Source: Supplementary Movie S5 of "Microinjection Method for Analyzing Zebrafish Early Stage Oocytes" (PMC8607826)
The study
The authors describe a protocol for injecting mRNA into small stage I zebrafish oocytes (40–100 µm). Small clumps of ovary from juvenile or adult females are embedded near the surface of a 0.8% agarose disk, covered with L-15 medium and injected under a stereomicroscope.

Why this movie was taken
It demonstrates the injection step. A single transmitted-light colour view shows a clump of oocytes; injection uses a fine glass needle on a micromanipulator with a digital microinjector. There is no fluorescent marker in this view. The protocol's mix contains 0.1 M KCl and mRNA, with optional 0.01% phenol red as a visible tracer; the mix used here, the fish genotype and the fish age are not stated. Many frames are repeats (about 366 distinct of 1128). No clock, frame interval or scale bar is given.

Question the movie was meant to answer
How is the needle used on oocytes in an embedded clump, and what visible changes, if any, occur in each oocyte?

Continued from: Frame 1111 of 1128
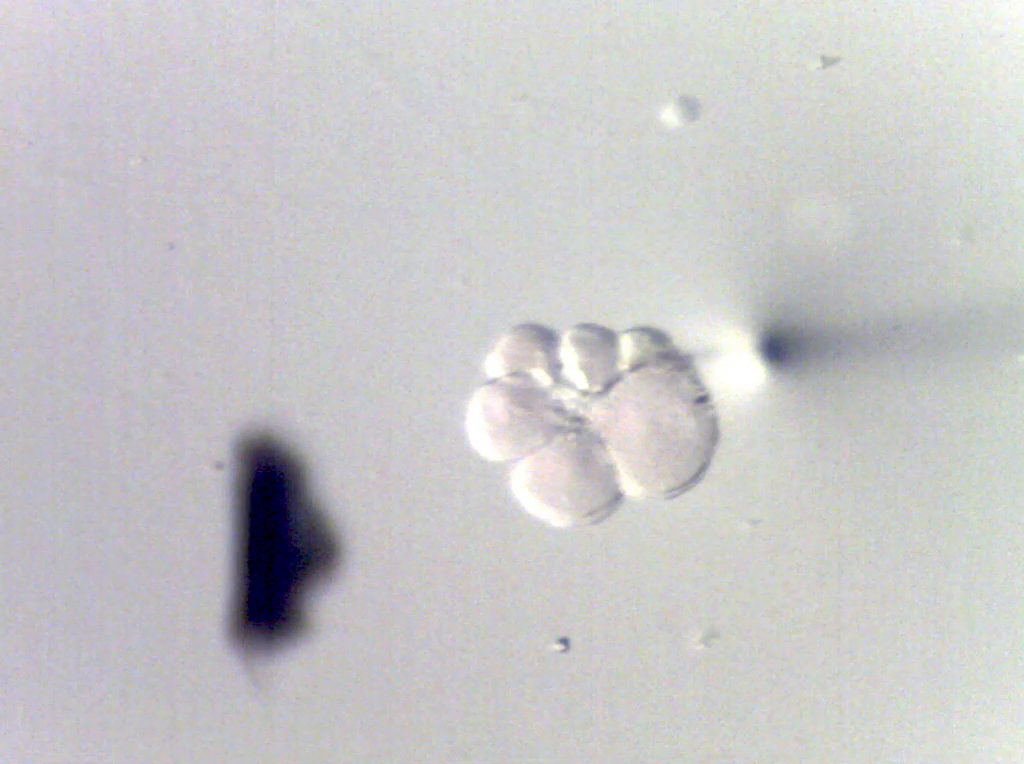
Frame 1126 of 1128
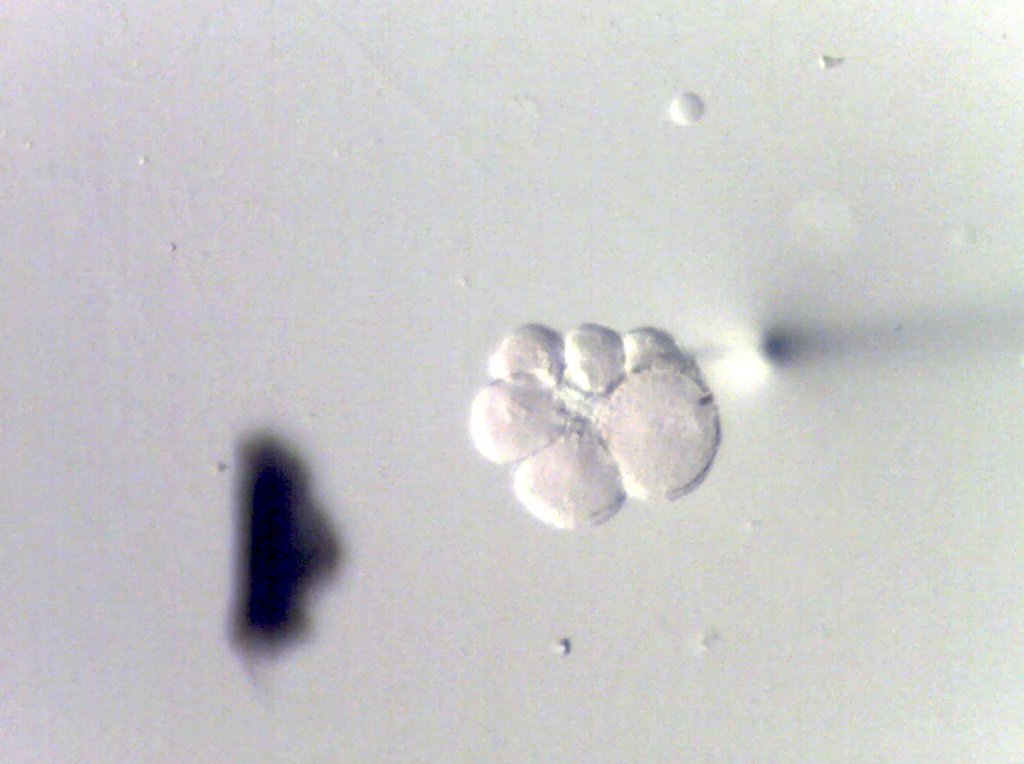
The six oocytes take up no further dose, and the movie is about to end with four of them dosed and two not. The operator's refocus, made early in the interval, brings back sharp rims and the third oocyte's granules together, so their fading was again optical and the presumed germinal vesicle shows no visible breakdown.

The small oocyte nearest the needle is probably being lined up for a fifth dose. With the cells sharp, a fine dark line in line with the shaft reaches roughly a third of the way across its outline, partly along the cell's own lower border, then blurs again. The tip therefore probably lies over this cell or just touches it. The rim is undented, and there is neither a pucker like the one that preceded entry into the fourth oocyte nor a phenol red-like pool, so entry is not shown.

The four injected oocytes keep smooth rims and their contacts, with only faint, diffuse tint and no visible leak, even in the small fourth cell. Together with their earlier tolerance of handling, this favours closed punctures and doses dispersed through the cytoplasm, though slow dye loss could add to the paling. Whether the mRNA is intact, translated or harmless to the oocyte needs later assays.

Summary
The clump is a group of about six young oocytes that agarose and shared tissue hold steady while a needle indents and then breaks through each target cell's follicle covering and membrane. No clock is given, so times are frame numbers. The largest oocyte was being pressed by frame 142, gave way at about 157 and took up tracer, almost certainly phenol red, from 193. The second gave way at about 395 and was dosed at 431. The third was probably entered by about 641 and dosed at 677. The fourth, a small one, was visibly puckered from about 837, gave way at about 901 and was dosed at 945. In the three larger cells the fluid began as a compact pool, then paled and spread, as expected for a small dye mixing slowly through dense cytoplasm. In the small cell it spread across much of the cytoplasm almost at once. The operator moved the clump and refocused between doses, and no injected cell collapsed or visibly leaked, so the punctures probably closed. At the end, two small oocytes had no obvious dose, though the needle was lined up with one of them.

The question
The movie answers this well for the visible changes, less so for the needle's exact depth. The operator moves the disk to bring each oocyte into line, advances the needle at a slant, often over other cells, and probably enters through the upper face. The cell surface first dimples; then the tip springs forward as it relaxes. This is clearest in the fourth oocyte (frames 837 to 907), visible in the first two and less marked in the third. The tip is usually drawn back slightly, fluid is released in one or two steps, and the needle withdraws. Frames 457 and 712 show a tinted pool that remains after the shaft fades from view. Later frames, to 1126, show only faint, even tint and rounded rims. The single view does not prove tip depth, nuclear position or complete resealing, and it cannot show mRNA delivery, translation or survival.

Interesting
First, the dose mixes rather than simply fading. In the first two oocytes the pool's strongest tint fell by half or more while the tint summed over the cell stayed about constant; in the third the sum fell only modestly. I am fairly sure of mixing, less of why it is slow: crowded organelles or a local pocket could contribute. In the small fourth cell the summed tint also drifted down, so loss there is not excluded. Co-injecting fluorescent dextrans and labelled mRNA, with timed confocal imaging, would separate these.

Second, no tint visibly reaches neighbours. Zebrafish germ cells share cytoplasmic bridges in the early cyst, but oocytes leave it to form follicles by pachytene [PMC10323243], so growing oocytes like these should have lost them, although diluted dye could pass unseen. My confidence is low to moderate; a bright small tracer beside a large dextran would test bridges and gap junctions.

Third, the oocytes tolerate strong indentation and the dose. The fourth cell folded and pressed on its neighbour before recoiling. A fresh pool spans roughly a third of a larger oocyte; if spherical, it adds only a few percent to volume and one or two percent to diameter, too little to see. Stability is well supported here, active resealing only inferred. Membrane-impermeant dye added after withdrawal, with and without external calcium, would test it.

